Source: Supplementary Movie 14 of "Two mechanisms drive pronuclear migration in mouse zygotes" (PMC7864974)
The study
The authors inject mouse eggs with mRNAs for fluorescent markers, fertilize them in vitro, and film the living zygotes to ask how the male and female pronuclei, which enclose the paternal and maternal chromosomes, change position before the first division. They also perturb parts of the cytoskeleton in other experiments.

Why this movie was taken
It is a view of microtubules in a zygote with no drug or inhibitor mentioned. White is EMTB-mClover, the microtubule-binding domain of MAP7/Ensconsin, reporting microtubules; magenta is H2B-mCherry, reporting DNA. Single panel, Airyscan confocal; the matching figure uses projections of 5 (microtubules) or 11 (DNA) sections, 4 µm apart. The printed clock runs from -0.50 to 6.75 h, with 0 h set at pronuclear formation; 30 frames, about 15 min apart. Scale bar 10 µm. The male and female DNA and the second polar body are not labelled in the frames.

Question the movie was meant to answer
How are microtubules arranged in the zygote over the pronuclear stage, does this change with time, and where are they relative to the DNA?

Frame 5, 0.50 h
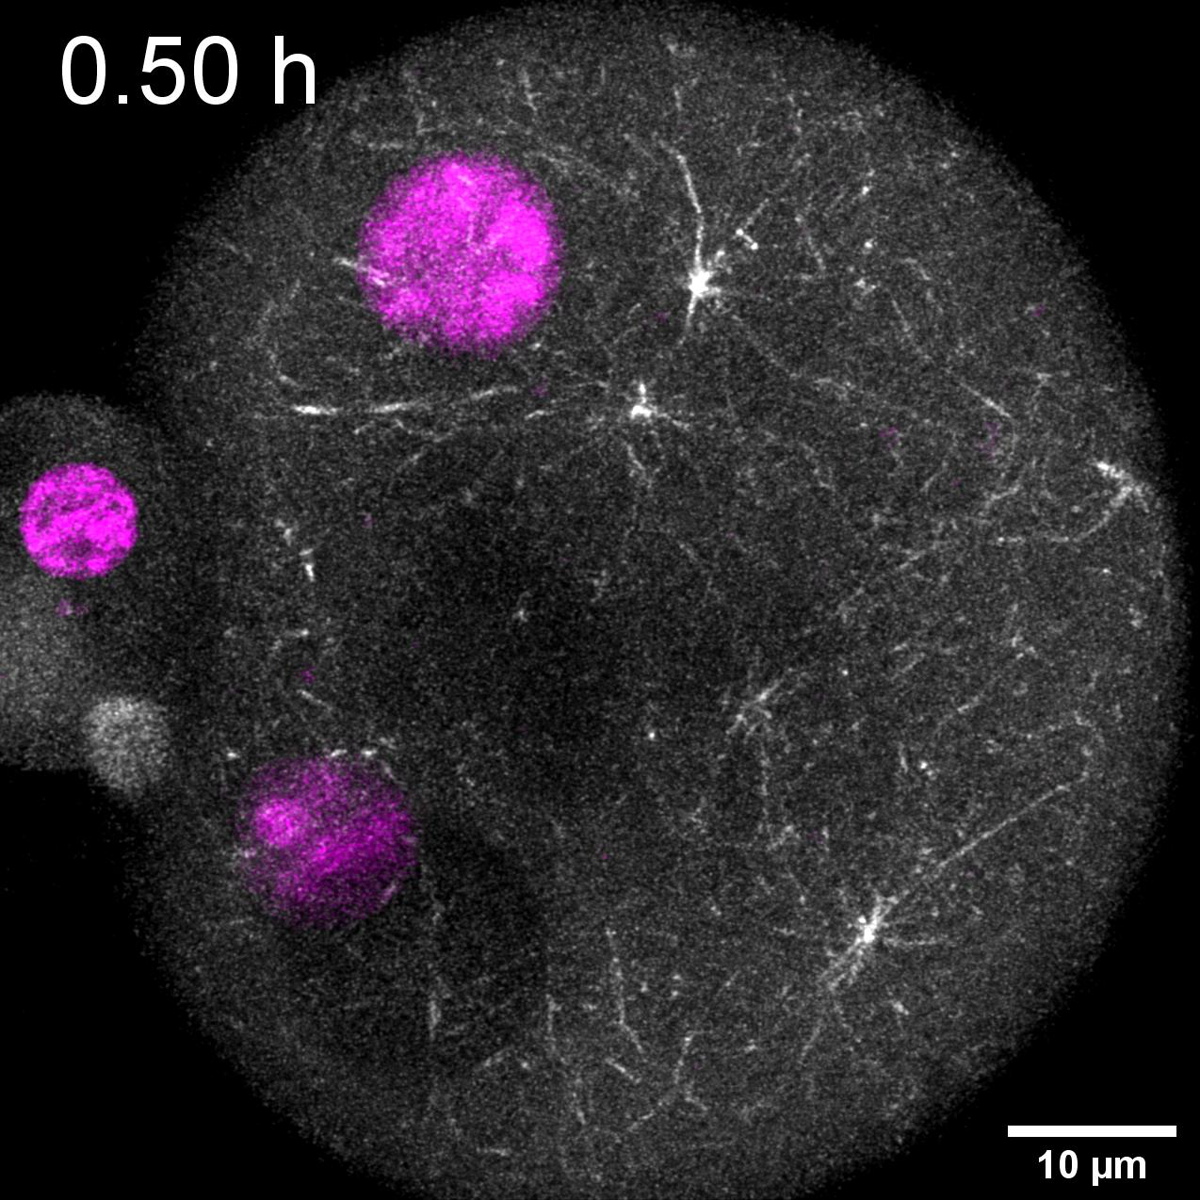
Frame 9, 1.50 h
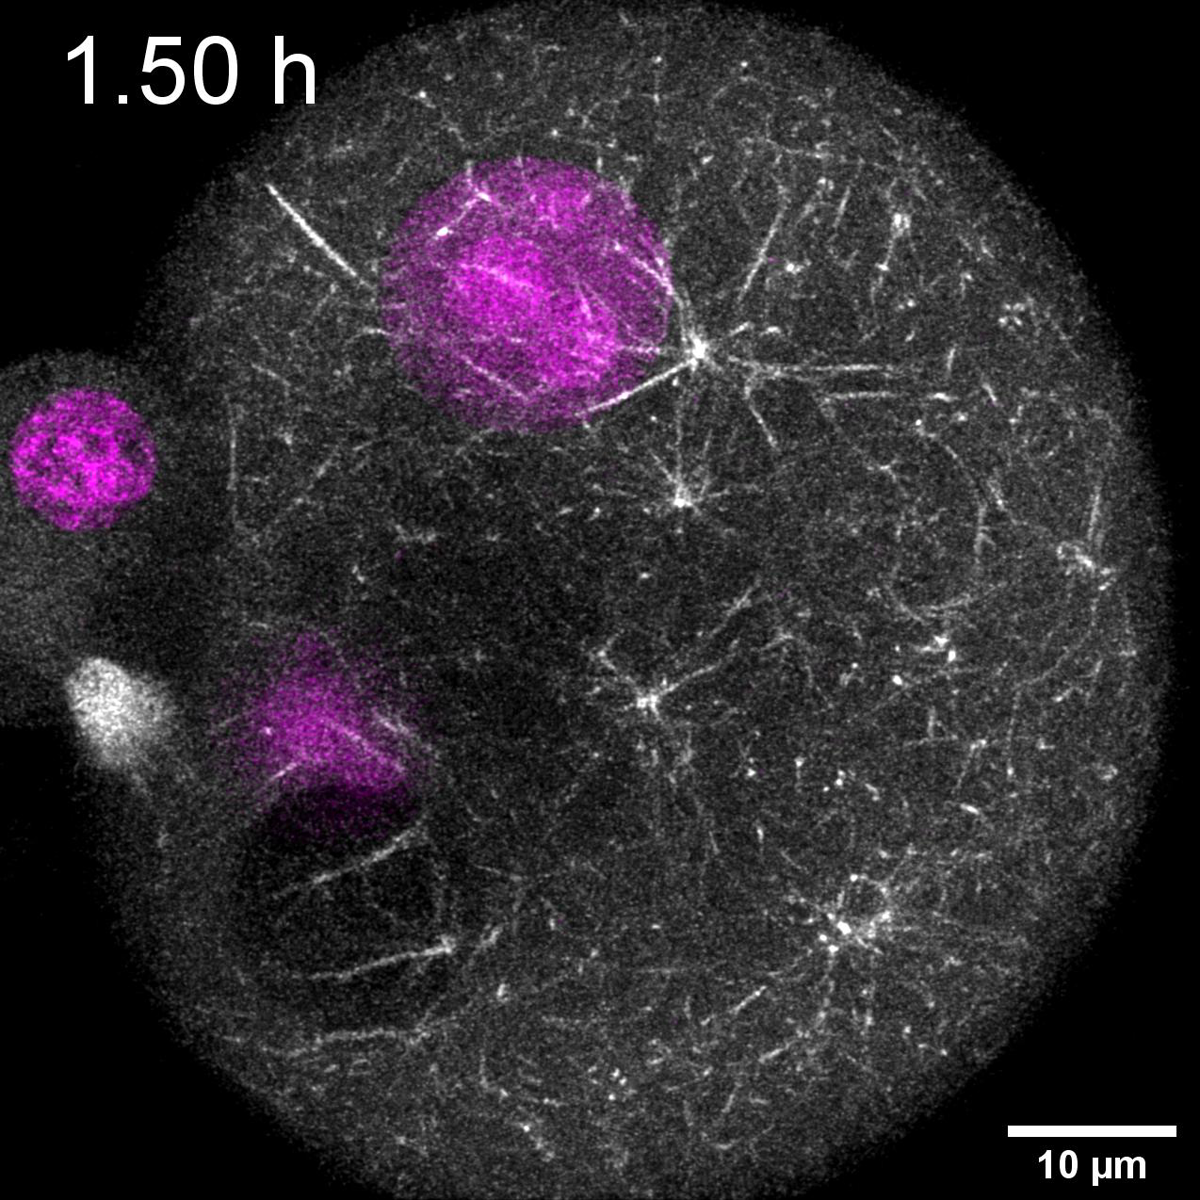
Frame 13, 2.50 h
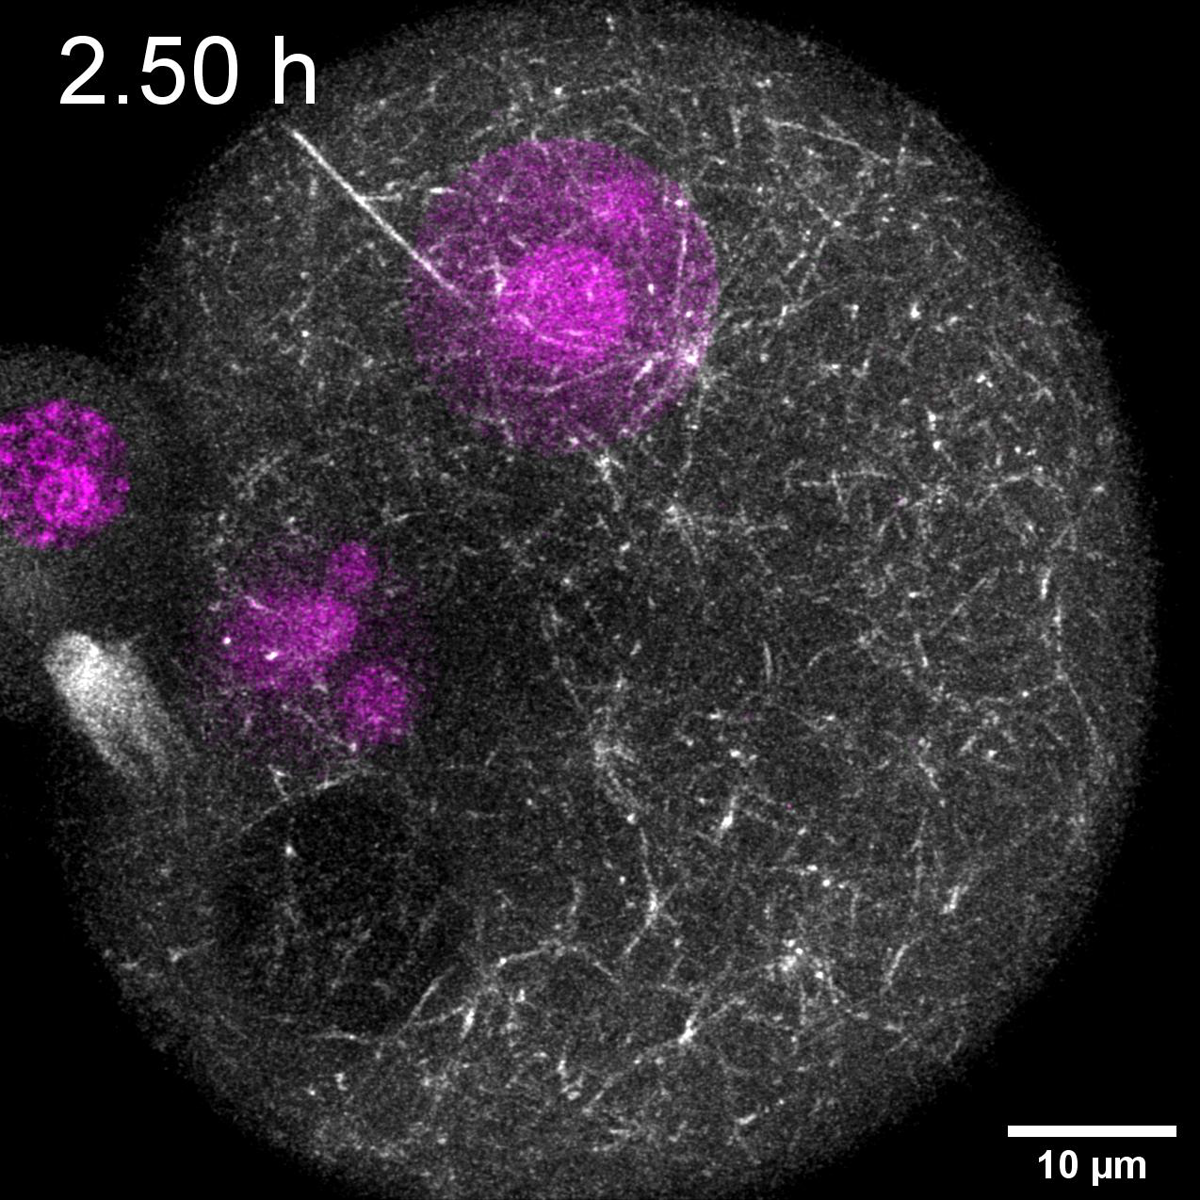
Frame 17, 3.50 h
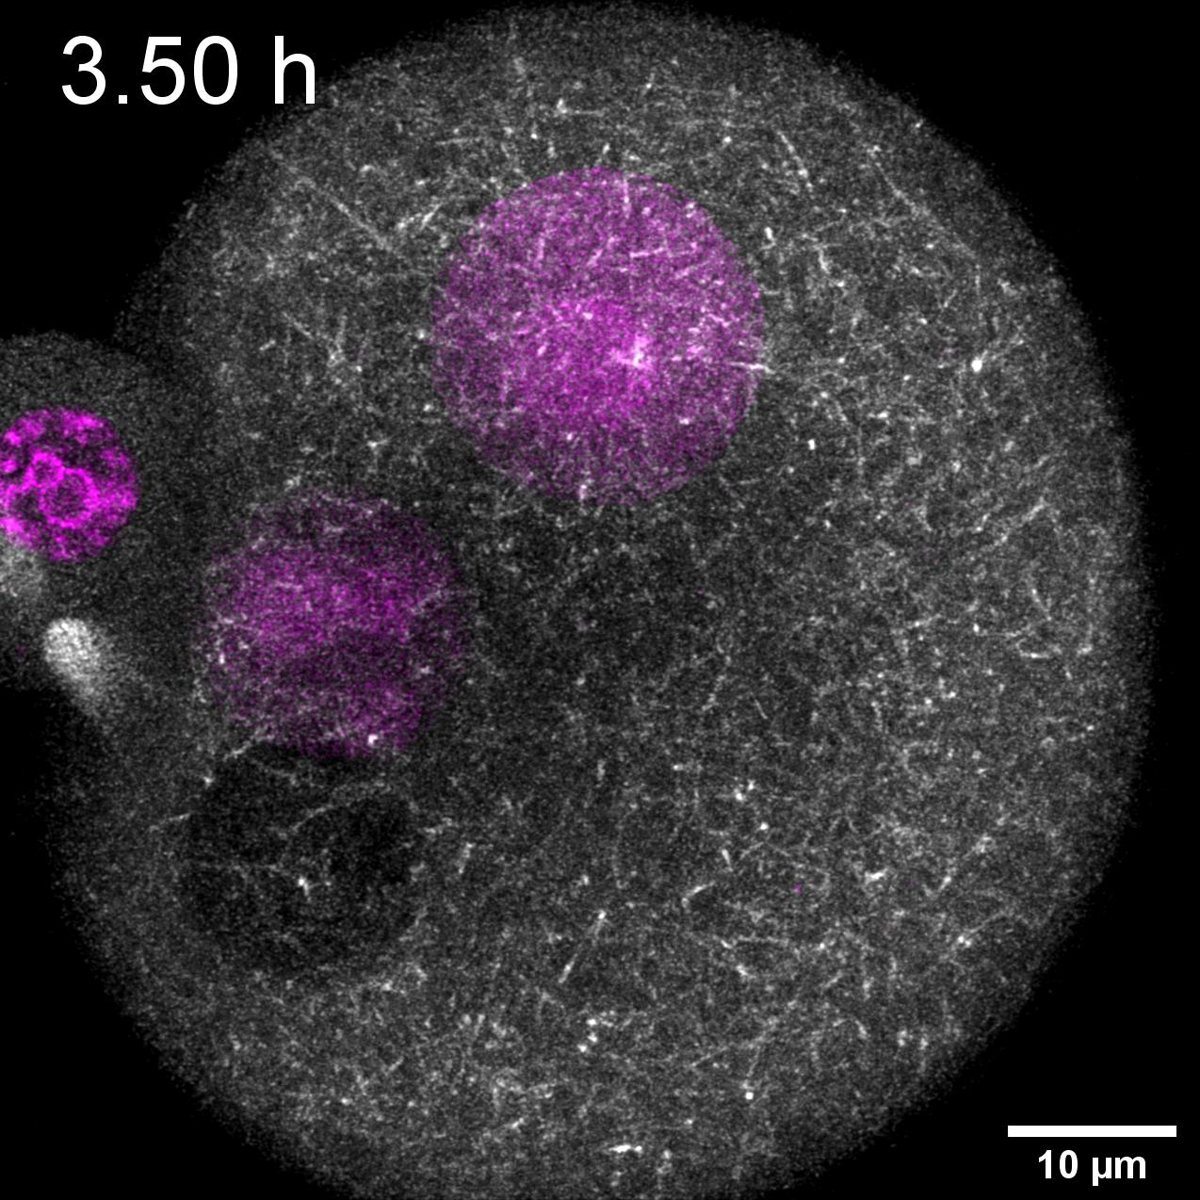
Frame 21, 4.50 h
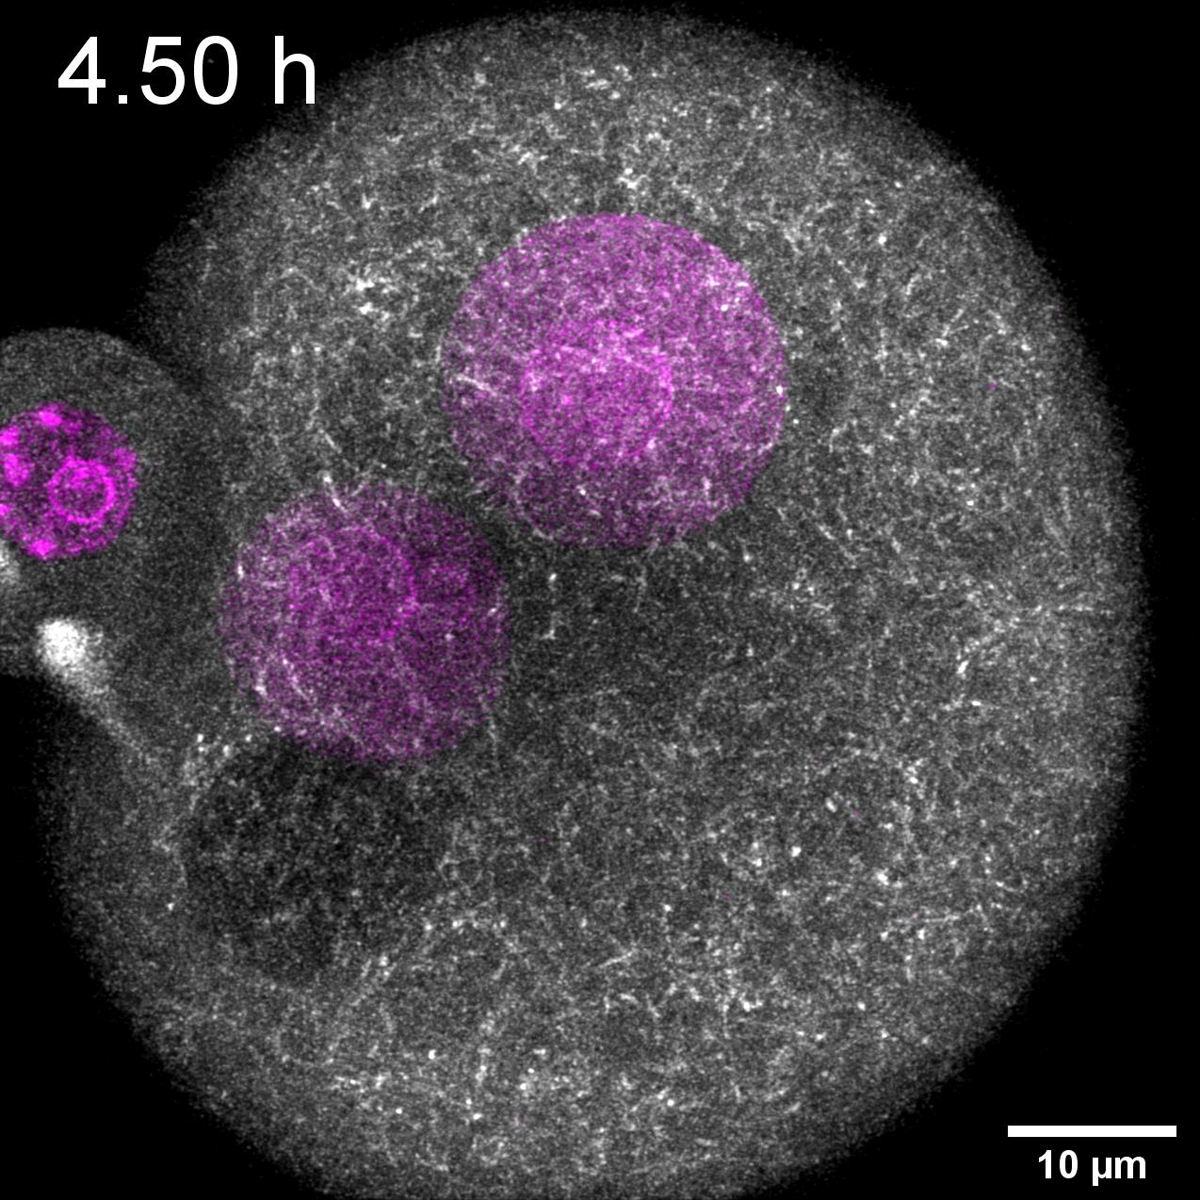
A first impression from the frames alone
A similarly large inert-looking sphere stays peripheral while the pronuclei centre. Seen: by rough reading relative to the cell outline, both pronuclei move about 12 µm nearer the cell centre from 0.50 to 6.75 h. The roughly 14 µm sphere, touching the female, moves only about 3 µm nearer, and the female appears to swing around it. Established: in mouse oocytes, nonspecific actin-driven active diffusion can centre large passive objects including oil droplets. Inference: if this sphere is an oil droplet, it is a built-in passive control, and late convergence would need something specific to the pronuclear surface, such as envelope-bound motors, rather than general size-dependent centring. Buoyancy, depth and the female's steric block are alternatives.

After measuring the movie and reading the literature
Likely oil droplet lags while pronuclei centre
In this one fertilized mouse egg, a round inert-looking sphere about 14-15 µm wide, probably an injected oil droplet, moves only about a third as far toward the middle as the two parental nuclei; the same paper already reports that such droplets do not centre.

Three things could not be tested: what the sphere is made of, how deep it lies, and why it lags. The evidence is one sphere in one zygote, seen in projection.

A newly fertilized mouse egg brings its two pronuclei from the edge to the middle. In this zygote a round, marker-poor sphere lies beside the female pronucleus, and the first reader noted that it hardly follows. The pixels agree. Between 0.5-1.0 h and 6.25-6.75 h the male came 8.7 µm nearer the centre, the female 10.9 µm and the sphere 3.1 µm. A second method gives 3.8 µm for the sphere, and artificial discs moved 0.5, 3 or 10 µm were recovered within 0.15 µm in 6 of 6 runs, so a pronucleus-like movement would not have been missed. The reader's 12 µm suits the female; the male moved less. The female swings about 60° around the sphere.

Some measurements cut the other way. The sphere is not still: it shifts 6.3 µm in all, about half of that inward. Late on, the female's core is as dark in the microtubule channel as the sphere, so darkness does not prove oil. Its fitted width also falls slightly.

Oil is still the likeliest identity. Droplets of similar look and size appear in transmitted light in Movies 4 and 12. Those are no controls for lagging, because there droplets are moved in beside the male or under Spire2 overexpression. No movie opened (0 of 5) holds an identified free droplet in an unperturbed zygote.

The biological point is already in the source paper. The authors report that droplets of 9-24 µm did not move inward, unlike pronuclei, and use this to argue against a global pressure gradient. The plots are in Supplementary Fig. 3, which was not available. They attribute the slow phase to microtubules and dynein. This zygote is in Fig. 7a, with the sphere visible and unremarked. The contrast with oocytes, where oil droplets are centred, is real.

The mechanism the reader inferred is only partly supported. A lagging passive body fits the absence of strong general centring. It does not place motors on the pronuclear envelope, since microtubule asters also move inward in a dynein-dependent way, and one sphere touching the growing female cannot separate passivity from obstruction or buoyancy.

What remains is a small inward drift open to several dull causes. The observation is sound and illustrates a control the authors already ran.

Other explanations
1. Obstruction or push by the enlarging female, which lies on the sphere's inner side. For: overlap or near-contact in projection throughout. Against: the female slides round by about 60°. Contribution about 0.3; not separable with one sphere.
2. Buoyancy or depth. No z data. The sphere stays dark in a projection of 5 sections 4 µm apart, so it is roughly within the slab (inference); movement in z would be missed. Contribution about 0.2.
3. Cortical anchoring. Against: 3-8 µm projected gap and 6.3 µm net displacement. About 0.1.
4. Vacuole or other membrane compartment rather than oil. Shape and darkness fit both. About 0.15.
5. Tracking or cell-centre artefact. Tested and not the cause: synthetic discs 6 of 6, second segmentation agrees, centre shifts 8 of 8.

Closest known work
PMC7864974 (source; opened, large parts of the text): nearest result; same comparison and same outcome with tracked droplets. It does not remark on this sphere. What is left as new: only one more likely example and a small inward drift of uncertain cause.
PMC7054987 (opened, passages): in prophase I oocytes all peripheral oil droplets of 5 to almost 30 µm moved toward the centre and were almost immobile in cytochalasin D; also centred in meiosis I. Different stage, opposite outcome.
PMC4725770 (opened, passages): proposes actin/Myosin-Vb coarse centring of big objects such as pronuclei in zygotes; 0.1 µm beads not centred; no large droplets in the passages read.
Ref. 34 of the source (microspheres and nanodevices, no global inward force): known only through the source text, not opened.

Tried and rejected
The first edge-based sphere fit jumped by several µm and was replaced by a median-filtered disc filter, then checked with synthetic discs and a second segmentation. Movies 4 and 12 were rejected as free-droplet controls: one droplet sits by the cone, the others in a Spire2-overexpressing egg, and no droplet distances were measured there. Movies 16, 17 and 19 gave no identified droplet. A search on injection methods did not settle the sphere's origin.

